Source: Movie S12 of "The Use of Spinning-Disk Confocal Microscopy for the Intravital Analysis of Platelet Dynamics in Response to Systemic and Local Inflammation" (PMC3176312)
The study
The authors develop ways to label platelets inside living, anaesthetised mice and film them by spinning-disk confocal microscopy in several tissues, with and without the bacterial product LPS, to see how platelets behave with vessel walls and leukocytes.

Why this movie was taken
It is the untreated control for the brain; a companion movie shows an LPS-treated mouse. Pial vessels of a C57BL/6 mouse are viewed through thinned skull with a 20× water objective. Injected antibodies give the colours: red, anti-CD49b (platelets; it also labels rare, larger, fainter NK cells); blue, anti-Gr-1 (neutrophils); green, anti-CD31 (endothelium). The vessel with bright green walls is an arteriole; the one with dim green walls is a postcapillary venule. It is a single overlay panel; the colours are captured one after another, so fast-moving objects may appear displaced between colours. Frame interval and playback speed are not stated. Scale bar 20 µm.

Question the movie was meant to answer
How do platelets and neutrophils behave in the arteriole and the venule of an untreated brain, and do they interact with the vessel walls or each other?

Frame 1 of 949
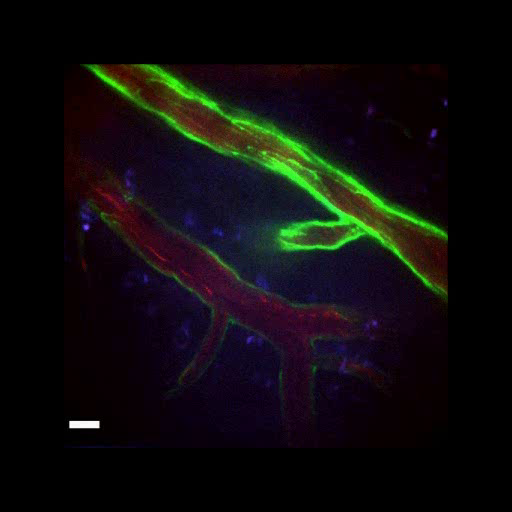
Two pial vessels run side by side over the cortex of a living, untreated mouse: an arteriole bringing blood in and a postcapillary venule draining it. Endothelial CD31 is strong along the arteriole and its short side branch, which fades out of focus and probably dives toward the cortex; it is weak along the venule, where smaller vessels join the trunk. In other tissues, inflamed venules are where leukocytes are captured, because shear is lower there and the endothelium displays selectins and integrin ligands. Resting endothelium shows little of these and releases nitric oxide and prostacyclin, which keep platelets quiet. The movie tests whether that non-adhesive state holds here without LPS.

At this moment blood appears to be flowing freely. CD49b-labelled platelets form thin streaks aligned with the venule's axis, as expected of cells moving during the exposure, while in the arteriole they merge into a diffuse haze, probably because flow is faster. No platelet clump or obvious wall-bound neutrophil is visible in either lumen, though one frame cannot prove that none is attached. Most discrete Gr-1-channel spots lie outside the two large lumens; they might be meningeal phagocytes that took up antibody, autofluorescent cells, or neutrophils in unseen small vessels.

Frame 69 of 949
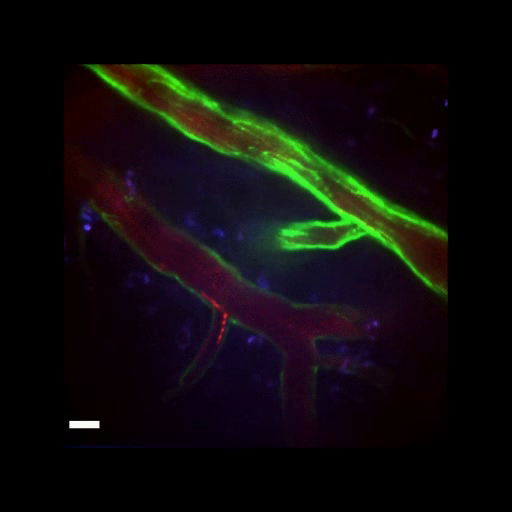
Blood keeps streaming through both vessels, and CD49b-positive cells pass through without accumulating. Shortly before this moment, an evenly spaced row of bright CD49b dots ran along the arteriole and was gone in the next image. A similar row now follows the wall of a narrow venular tributary and turns into the trunk. Each row is probably one bright object caught repeatedly as it moved during image capture, since separate cells would rarely be so regular. It could be a strongly labelled platelet or a small aggregate; a train of platelets remains possible.

If so, the wider dot spacing in the arteriole, about 8 µm against 5 µm in the tributary, suggests that this object moved roughly 1.7 times faster there, provided the repeats are equally timed. The bend also suggests that the trunk drains away from the other branches. A CD49b spot seen briefly near the venular wall did not stay, so no lasting adhesion is evident.

The Gr-1-channel spots outside the vessels hold their positions, which fits resident or arrested cells rather than circulating neutrophils.

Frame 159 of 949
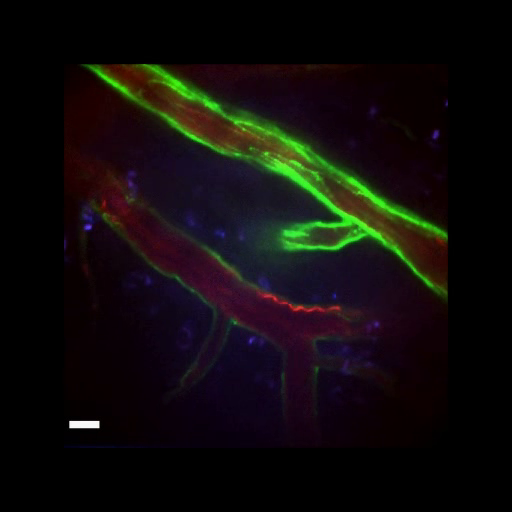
CD49b-positive cells still travel through both vessels without building up on either wall. A cluster of bright spots lay at the narrow tributary's mouth in two successive images, with its pattern shifted, then cleared; others in the arteriole and along the venular wall also vanished.

Now a wavy CD49b track about 50 µm long hugs the wall where the wider tributary joins the venular trunk. It is probably one strongly labelled platelet, or a small cluster, recorded as it moved. Near a wall, flow is faster on the lumen side, and this shear makes discoid platelets tumble, which could explain the regular waves. A platelet string tethered to the endothelium is possible but less likely, since nothing was attached here before. If tumbling also produced the earlier dotted rows, dot spacing is an unsafe measure of speed, so my flow comparison should be treated as unproven.

Neutrophils are also passing. A Gr-1 signal about 30 µm long lay in the wider tributary in one image only, as expected of a cell carried by the blood. A small Gr-1 spot, about 5 µm wide, is now moving through tissue just outside that tributary, about 12 µm from its previous position. It may be a neutrophil in a capillary that CD31 does not show here. The other extravascular spots hold position, and no neutrophil is clearly seen rolling or binding platelets.

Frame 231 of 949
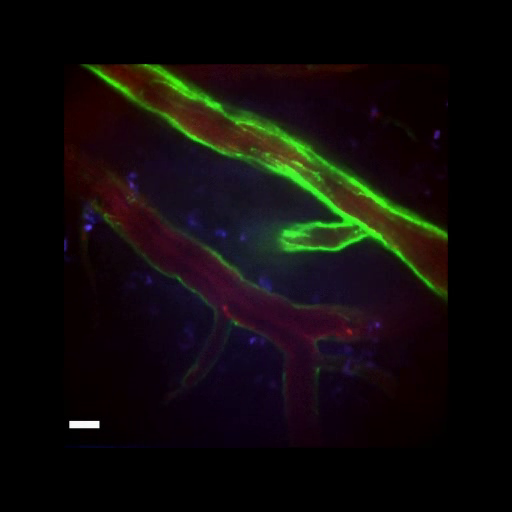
The venular wall remains non-adhesive: the wavy CD49b track is gone in the very next image, leaving no deposit on the endothelium. This argues against a tethered string and favours a passing platelet or small cluster. That next image shows another bright object's path, bent out of the fine side tributary beside the fork and along the wall toward the trunk, which fits side branches draining into it. A fainter remnant in the fine tributary lasted one image more.

Other strongly labelled CD49b objects appear one at a time, in the arteriole near its side branch and at the downstream end of the visible venule, without staying. Two more have now appeared, one where the narrow tributary enters the trunk and one near the wall of the wider tributary. Both are compact, perhaps because slow near-wall flow at branch points blurs them less; later frames must show whether they pause or attach.

The small Gr-1 spot outside the wider tributary kept moving in one direction, roughly 6–13 µm per image, passed the tributary's far end and was lost. Such a steady path fits a neutrophil, or a labelled fragment, travelling in an unseen capillary; crawling in tissue cannot be excluded without the time interval. The other extravascular spots stay put. No neutrophil is clearly seen rolling or carrying platelets.

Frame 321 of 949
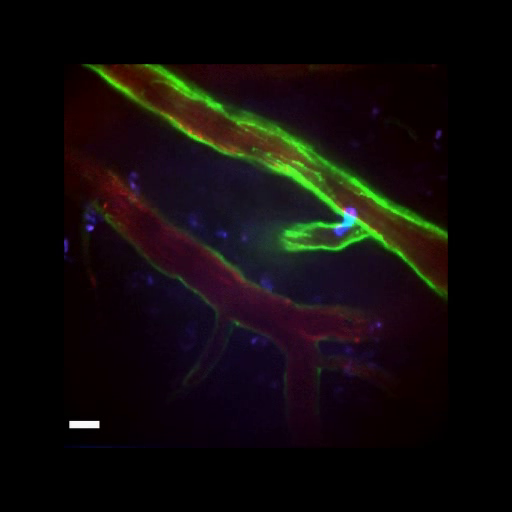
A Gr-1-labelled cell, most likely a neutrophil, has reached the mouth of the arteriole's side branch. Its bent signal, about 22 µm long and 10 µm wide, spans arteriolar lumen, wall and branch, as expected of a cell caught at the flow divider. Moving neutrophils look different here: earlier in the interval a Gr-1 streak about 35 µm long lay in the side branch for one image, and the image just before this one shows a faint streak along more than 100 µm of the arteriole, brightest beside the branch. It might be the same cell arriving. The sharp outline now suggests that this cell has slowed strongly or stopped. Its overlap with CD49b signal does not establish platelet binding.

Platelets still do not accumulate, though one contact is longer than usual: a CD49b spot on the venular wall at the downstream end has held its place in the last three acquired images, a probable brief attachment. The spot near the wider tributary's wall lasted one further image, and later signals there lay at shifted positions. The spots at the narrow tributary gave way to others farther down the trunk wall, then cleared. In the arteriole a row of CD49b dots passed, with some entering the side branch, followed by pairs spaced widely along it, supporting repeated capture of moving objects.

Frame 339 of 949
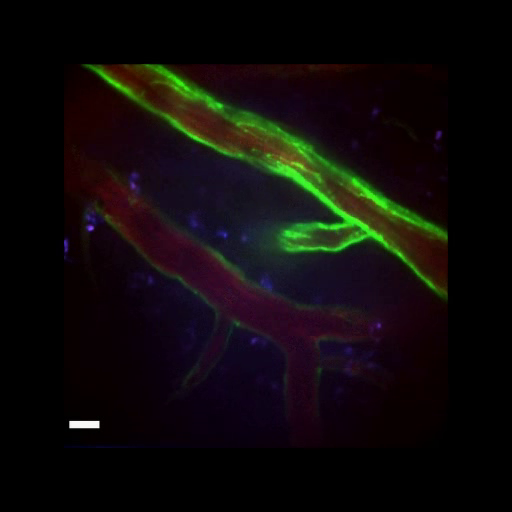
The Gr-1-labelled cell stopped at the arteriolar branch point for three successive acquired images and then let go. Its position changed by less than 1 µm, whereas Gr-1 signals elsewhere have moved or vanished from one image to the next, so this was a real pause rather than a slowly refreshed image. It is now gone, leaving no label on the endothelium. The shape fits a neutrophil draped over the wedge between the two channels, one end in each. If that wedge faces oncoming flow, opposing drag could hold the cell until it slipped into one channel. In most tissues arterioles support little or no leukocyte adhesion (PMC5438556), which favours such mechanical lodging, but a brief bond cannot be excluded. Its exit route was not seen.

Patchy CD49b signal lay at both ends of the cell in all three images, dimmest in the second, and left with it. One or more platelets may have been held against it; repeated passing platelets or some spill from the very bright Gr-1 signal remain possible.

Meanwhile the CD49b spot on the downstream venular wall released. A closely spaced, slightly wavy CD49b row about 65 µm long appeared in the arteriole, and a streak in the fine side tributary beside the fork. Both have largely cleared, so platelets still do not accumulate.

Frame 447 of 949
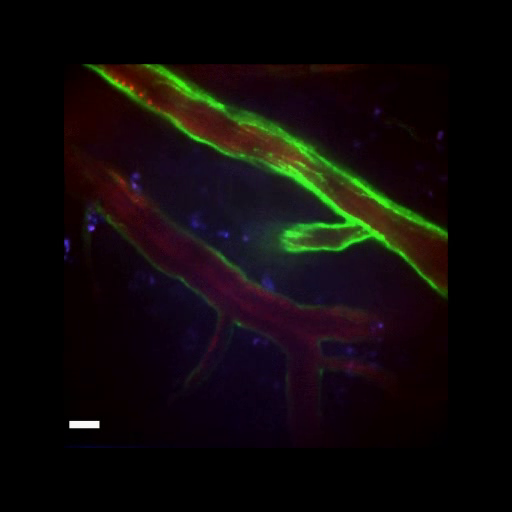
The arteriolar branch point holds nothing after the neutrophil's departure: one CD49b spot touched the wall just above it in a single image and left, and no Gr-1 label has stayed there. This fits a brief mechanical pause better than endothelial activation, though one cell is thin evidence. Other neutrophils have passed without stopping. A faint Gr-1 streak lay along most of the visible arteriole in one image, and another, about 45 µm long, crossed the venule's downstream end; each was absent from the next image.

Platelets are most visible as near-wall traffic. CD49b streaks brightened along the venular wall facing the arteriole, faded, and now appear on that wall farther downstream, with others in the narrow tributary and a side tributary. A row of dots also hugs the arteriolar wall, about 5–8 µm apart, probably one object recorded repeatedly. In flowing blood generally, red cells crowd the centre and push platelets outward, where slower flow blurs them less. Margination could therefore explain these signals without adhesion, and the venular streaks' failure to persist supports that; the new row still needs later frames.

Extravascular Gr-1-channel spots remain in place, and no neutrophil clearly rolls in the venule.

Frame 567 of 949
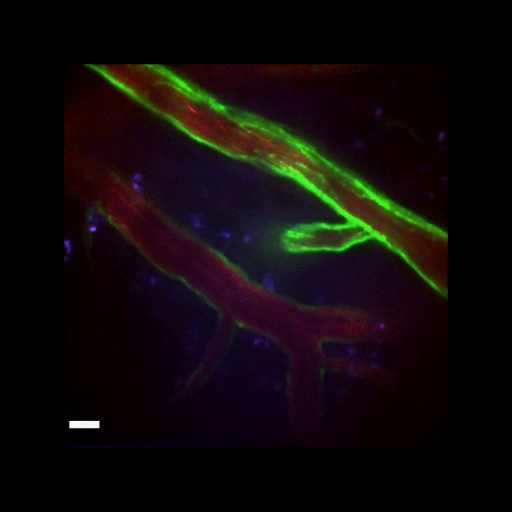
The venous and arteriolar endothelium still holds no platelets for long. The CD49b row that hugged the arteriolar wall was gone in the next image, so it was passing traffic rather than a lasting deposit, as margination would predict. The streak in the narrow tributary also cleared. A CD49b spot at the arteriolar branch point lasted one image, and a compact spot near the venular wall just downstream of the narrow tributary's mouth did not stay.

The longest contact was farther downstream, on the venular wall away from the arteriole. A CD49b streak lay along it in five successive images, brightest in the second and third, then faded away. Its outline changed, so it was probably several platelets slowing or touching down one after another, but a short attachment of some of them is possible.

A short CD49b streak, about 7 µm long, now lies inside the arteriole's outline, away from its side walls. It could be a platelet in the lumen or one skimming the roof of the vessel: the lengthwise CD31 lines nearby probably mark borders of flow-aligned endothelial cells, suggesting that the focal plane grazes the wall there. Later frames must show whether it stays.

Most extravascular Gr-1-channel spots hold position, and no neutrophil is clearly seen adhering or carrying platelets.

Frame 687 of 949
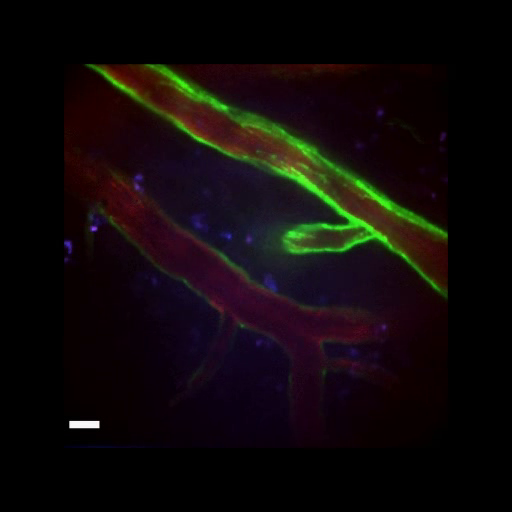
A platelet has briefly attached in the venous tree and let go. A compact CD49b spot, about platelet size, sat at the mouth of the fine tributary beside the fork in six successive acquired images without shifting by more than about 1 µm, while streaks passed around it, and was then gone. Passing objects here change from image to image, so this is probably one cell held by a short-lived bond or lodged in slow flow at the corner, a touch-down contact rather than lasting adhesion. No clump grew on it.

Elsewhere CD49b objects only passed. The short streak inside the arteriole's outline was gone in the next image. A bright track about 35 µm long ran through the narrow tributary, with shorter ones in the arteriole and at the trunk's downstream end; later a streak followed the wider tributary's wall and a wavy track about 65 µm long crossed the downstream trunk. None built into a deposit. The arteriole's calibre shows no obvious change.

A faint Gr-1 streak now lies along much of the arteriole, probably a neutrophil smeared by fast flow. Extravascular Gr-1-channel spots hold position. A few also carry CD49b-channel signal, which fits autofluorescence or antibody uptake, though bound platelets cannot be excluded. No neutrophil clearly rolls or adheres.

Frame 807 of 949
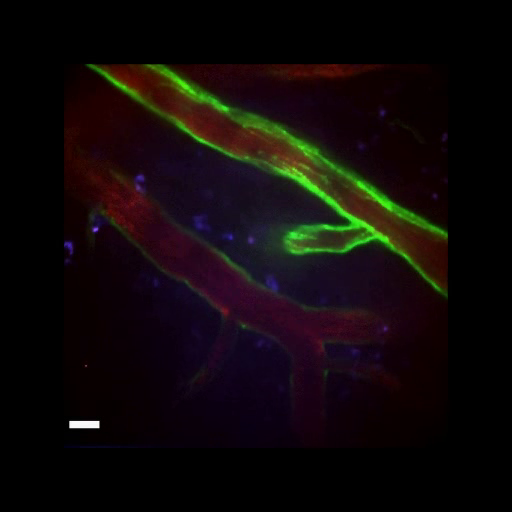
Platelets keep moving along the venular margin without accumulating, so the untreated endothelium still appears largely non-adhesive. About midway through the interval, CD49b brightened at the trunk's downstream end and as a streak on the wall facing the arteriole; both soon faded. In the thin vessel beside that downstream end, a faint spot appeared twice, the second time nearer the trunk, perhaps one platelet draining slowly or two separate cells.

A compact CD49b spot now sits at the corner where the narrow tributary enters the trunk, with a weaker one at the main fork. The corner spot has been present in the last four acquired images, faint at first and brightest now, after an earlier visit that lasted one image. It may be a single platelet held there and changing in focus, or several arriving at the same point. Slow or disturbed flow at such corners probably lets platelets linger, though a transient bond is possible and later frames must show when it leaves.

A Gr-1 streak about 40 µm long crossed the fork's other main branch in one image, probably a circulating neutrophil. The arteriolar wall and branch point remain clear. Extravascular Gr-1-channel spots keep their relative positions, and no neutrophil clearly rolls or adheres. A CD49b band beyond the arteriole has brightened, probably blood in another vessel made visible by slight tissue drift.

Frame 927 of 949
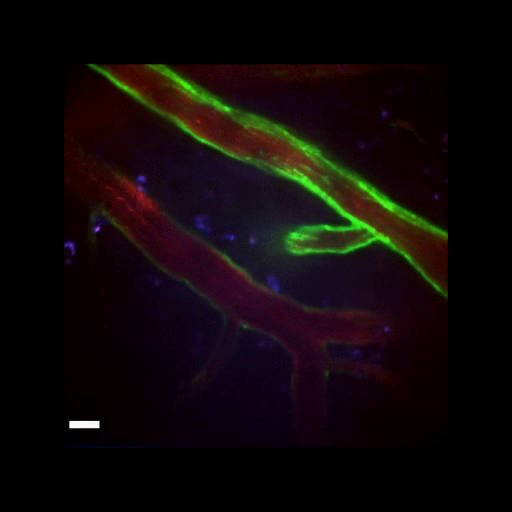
The untreated vessels still carry platelets without retaining them as the movie nears its end. The compact CD49b spot at the narrow tributary's corner dimmed over the next two acquired images and then disappeared, so it was a short stay that left no deposit. Three CD49b dots passed in the arteriole, then a wavy track about 20 µm long appeared in the fine side tributary and cleared, and a longer dotted row followed along the arteriole's far wall. CD49b now brightens the thin CD31-lined vessel beyond the arteriole, probably as platelets cross a capillary.

The trunk's downstream end shows the heaviest traffic: streaks brightened along the arteriole-facing wall, then along both walls, faded, and have returned beside that first wall. This shifting pattern fits marginated platelets more than a growing thrombus. The focal plane may also graze the near-wall layer there, making them easier to see. The newest patch lies beside a stationary Gr-1-channel spot, but that spot was there before it, so overlap does not show binding.

A faint Gr-1 streak along the arteriole in a single image was probably another neutrophil passing at speed. No neutrophil clearly rolls or adheres, and the platelet stays seen so far have all been short, which supports a largely quiescent endothelium.

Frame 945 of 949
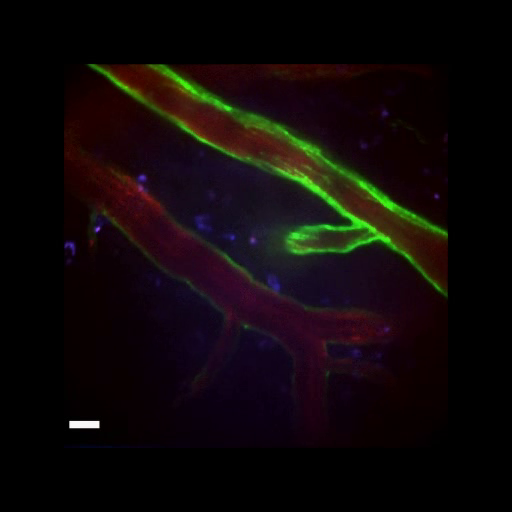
Platelets still skim the walls without sticking as the movie closes. The dense CD49b patch at the venular trunk's downstream end dispersed, and a narrower streak then returned along the arteriole-facing wall, which favours renewed marginated traffic over a growing thrombus. Between these, an interrupted, dotted CD49b track ran for about 200 µm along the arteriole's venule-facing wall and cleared completely in the next image. So long a path in one image fits a bright platelet or small cluster carried fast along the wall. Fresh spots in the wider tributary and in the thin vessel beside the trunk's downstream end are too new to judge.

Each acquired image fills six movie frames, so only a signal that outlasts six frames has really stayed. By that measure the neutrophil's stop at the arteriolar branch, three images long, and the platelet spots held at venular junctions for up to about six images, were real pauses; all had ended without leaving a deposit.

The Gr-1-channel spots outside the trunks stay put. Overall, untreated endothelium shows no lasting platelet or neutrophil adhesion. CD49b signal on the paused neutrophil leaves one possible, unproven platelet–neutrophil contact, and contacts shorter than one image could escape detection.

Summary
A pial arteriole delivers blood and a postcapillary venule drains it. In resting vessels generally, endothelium shows few adhesion molecules and releases platelet inhibitors, so blood cells pass with little binding. The movie largely fits that state. Frame interval is unknown, so times are frame numbers; each acquired image fills six frames.

At frame 1, CD49b-labelled platelets streaked along the venule and formed a haze in the arteriole, probably because flow is faster there. Dotted or wavy CD49b tracks appeared near walls (for example frames 57, 159, 651 and 933), each for about one image; most are probably single platelets or small clusters recorded as they moved. A few CD49b spots stayed longer: on the downstream venular wall (309–321), at the fine tributary's mouth (639–669, six images) and at the narrow tributary's corner (789–819, possibly several arrivals). All left. Neutrophils passed as Gr-1 streaks seen in one image each, in the arteriole or its branch (273, 315, 369, 687, 915) and in the venous tree (111, 435, 717). One Gr-1-labelled cell stopped at the arteriolar branch point for three images (321–338), then left. Arteriolar calibre did not obviously change.

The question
Platelets flow through both vessels and skim the walls, with a few short touch-downs in the venous tree but no lasting adhesion or growing deposit. Neutrophils mostly pass too fast to be resolved; one paused in the arteriole, and none clearly rolled or adhered in the venule. CD49b signal lay at both ends of the paused cell, so a platelet contact is possible but unproven. By contrast, in the LPS companion movie several Gr-1-positive bodies stay fixed throughout; by the same test none does inside a vessel here. Bonds shorter than one image and true speeds remain unresolved, and one field per condition is limited evidence.

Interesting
First, the neutrophil bent across the arteriolar branch point (321–338) really stopped, since Gr-1 signals elsewhere moved from image to image. Arterioles usually support little or no leukocyte adhesion (PMC5438556), so opposing drag on a flow divider may have held it. The pause is fairly certain, the cause is not. Faster imaging with selectin or integrin blockade would separate drag from bonding.

Second, Gr-1-channel spots persist outside the trunks, and a few also carry CD49b-channel signal. They may be perivascular phagocytes, autofluorescent cells, or neutrophils in unseen vessels; a widely used anti-Gr-1 clone also affects monocytes and macrophages (PMC4220669), though the clone used here is not stated. One small spot travelled steadily through the tissue (153–201), suggesting an unseen capillary. Isotype controls, Ly6G labelling and depth stacks would help.

Third, the longer CD49b stays occurred mainly at venular junctions and along the downstream walls. Slow or disturbed flow could make platelets linger there, priming these sites for capture during inflammation. The stays are fairly certain, but the cause is unproven and focus may bias it. Particle-tracked flow maps before and after LPS, with GPIb blocked, would test this.

